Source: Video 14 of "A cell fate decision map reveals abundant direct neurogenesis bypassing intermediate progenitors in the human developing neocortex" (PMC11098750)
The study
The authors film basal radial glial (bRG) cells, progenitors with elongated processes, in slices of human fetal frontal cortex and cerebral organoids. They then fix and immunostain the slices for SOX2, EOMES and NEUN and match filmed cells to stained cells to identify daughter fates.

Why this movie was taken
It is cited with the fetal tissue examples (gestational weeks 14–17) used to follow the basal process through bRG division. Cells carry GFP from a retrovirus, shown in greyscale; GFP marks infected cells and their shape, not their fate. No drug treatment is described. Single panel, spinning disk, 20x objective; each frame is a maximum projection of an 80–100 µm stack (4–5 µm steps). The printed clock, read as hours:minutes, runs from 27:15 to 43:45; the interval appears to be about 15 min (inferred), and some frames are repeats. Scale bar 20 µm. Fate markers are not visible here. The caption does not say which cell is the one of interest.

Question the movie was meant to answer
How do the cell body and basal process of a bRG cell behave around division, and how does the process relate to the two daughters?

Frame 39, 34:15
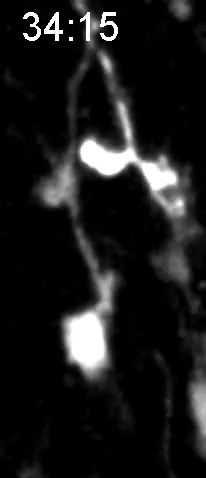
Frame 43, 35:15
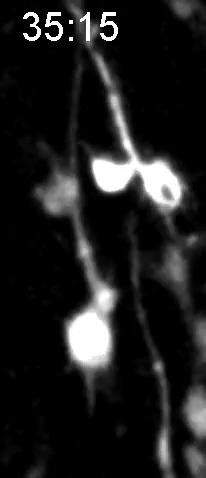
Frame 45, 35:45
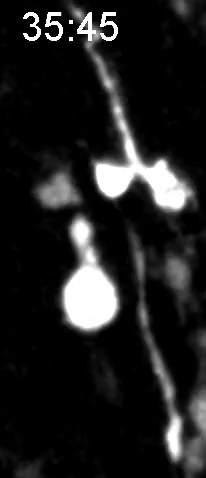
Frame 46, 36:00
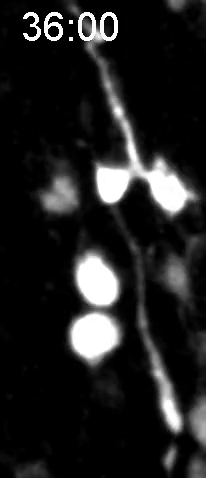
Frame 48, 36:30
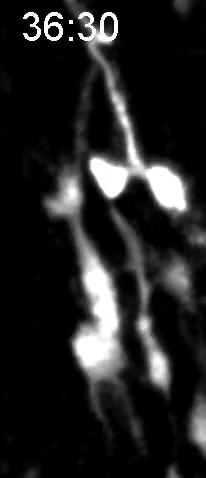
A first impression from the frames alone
The basal process drains before and during mitosis, then refills along the same route within about 30 minutes. Seen: the process slims from about 33:45, before the soma is spherical. By 35:45 it is only a short stub with a bright varicosity and a faint spot farther along, and at 36:00 little but an isolated spot and streak remain. At 36:30 a fibre tens of micrometres long occupies the old route again, and by 37:00 it is as evident as hours earlier. Established: human radial glia can thin their fibre to intermittent varicosities at mitosis (cited in the notes). Inference: cytoplasm is drawn into the rounding soma and later pumped back through a persistent thin tube to one daughter. The early start suggests the draining is prepared before mitotic rounding. Rapid retraction and regrowth is the alternative.

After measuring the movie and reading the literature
Dividing brain progenitor's long fibre fades, then reappears
In one filmed human fetal brain progenitor the long fibre fades almost to nothing as the cell rounds up and divides, and within about 45 minutes it is visible again on nearly the same path attached to one daughter, a behaviour already described for human radial glia.

What could not be tested comes first: with cytosolic GFP, 15-minute frames and projected, filtered images, a persistent thread cannot be strictly separated from fast retraction and regrowth.

The fading itself is real in this cell (1 of 1). Far from the soma the basal fibre falls from 40-65 grey levels to 26 at 35:30 and background at 35:45. It shows a streak at 36:00, is half restored at 36:15 and normal by 36:30-37:00, while a neighbour's fibre is unchanged. Measured against that neighbour, the returned fibre lies within about 1 µm of its last visible route. The route had already straightened by 3-4 µm before the loss, and the fork sits several µm lower afterwards.

The first reader's early slimming is mixed. Distal width is slightly low from 33:30, by less than a pixel; distal signal drops clearly only from 34:45; the proximal part does not thin. The soma is already rounding by then, so draining ahead of rounding is not supported.

Among five other movies, loss and return are seen in two. Video 9 has weak support for the loss and a clear return. In Video 10 the loss is judged by eye only, because my measure also missed a fibre I could see; the return is measured. Video 1 thins and beads, but its outer end is lost and not regained. Video 13 keeps a faint process by eye. Video 15 cannot be scored. So 3 of 6 cells show the sequence, only this one measured cleanly.

I favour a persistent thread, about 70%, because a spot and streak stay fixed on the route, the route is recovered, and beads outlast the fibre in Video 1. Against it, the last visible fibre dims from tip to soma and ends in a blunt stub, and Video 1 truly loses its outer end. Retraction and regrowth keeps about 22%. Flow of cytoplasm between fibre and soma is untested.

The source paper shows the cell in Fig. 5f, unmarked at the two-ball stage and then inherited by an EOMES+ daughter; Fig. 4a and Extended Data Fig. 5c show similar round cells. The text passages read do not discuss the fading. PMC5290330 already reports, in human radial glia, near-undetectable thinning with varicosities and re-expansion straight after cytokinesis. Only the basal cell type is added here.

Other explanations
1. Rapid retraction and regrowth on the old track, about 22%. For: tip-to-soma dimming, blunt stub, outward return; outer fibre truly lost in Video 1; full retraction reported for human neuroepithelial cells, 40 of 40. Against: fixed spot and streak, return within 1 µm, no intermediate tip seen (though it could pass within one 15-min gap).
2. Display processing (background subtraction, median filter; Methods) turning a faint thread into absence: about 50% as a contributor, under 5% alone. Against as sole cause: neighbouring fibre unchanged.
3. Fibre leaves the imaged depth, about 3%. Against: 80-100 µm stack, timing locked to division here and in Videos 9 and 10.
4. Soma moving up the fibre: real for the proximal part, and probably the cause of the straightening before loss (inference). Cannot explain fading far above the soma.

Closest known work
PMC5290330 (opened): human radial glia keep the basal fibre in M-phase; it becomes 'nearly undetectable except for intermittent varicosities' as 'cytoplasmic contents stream to the soma', and 'immediately following cytokinesis the basal fibre re-expands' on one daughter. Same: species, GFP in slices, sequence, proposed mechanism, and sampling finer (4-6 min). Different: early forebrain and organoid radial glia dividing at the ventricle. What is left as new: only the cell type (basal radial glia, with somal translocation) and, in 1 cell, the distal part fading while the proximal part keeps its width. The same paper describes the rival (true retraction in neuroepithelial cells).
PMC11098750 (source, opened): shows this cell, passages read do not discuss it.
PMC7822038 (opened): review; passages read cover inheritance and varicosities, not mitotic thinning.
PMC7467727 (outer radial glia; not opened). Earlier primary papers on basal radial glia were not available to open, so a prior report in that cell type is not excluded.

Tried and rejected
- Exposure, bleaching, focus: rejected by the neighbouring fibre. Spliced frames: none in window.
- Draining prepared before rounding: not supported, although distal width is slightly low from 33:30.
- Exact return to the same fork: narrowed.
- Volume budget: impossible, soma saturated.
- Video 10 loss: not established by measurement. Fixed-window trace failed; the soma-relative trace reads 38 against control 43 at 19:30, when a thin fibre is visible by eye, so it misses a visible case; local contrast falls from 16-24 to 8 at 19:45 but controls span 1-33. Its return (36-60) exceeds the controls.
- Video 9: ratio 0.9-1.3 at 20:30-21:00 against mostly 1.5-2.2 before, but one early frame is 1.02.
- Video 13: trace caught a bright bystander, invalid.
- Main movie frames 39-40: trace jumps to a bystander below row 135.

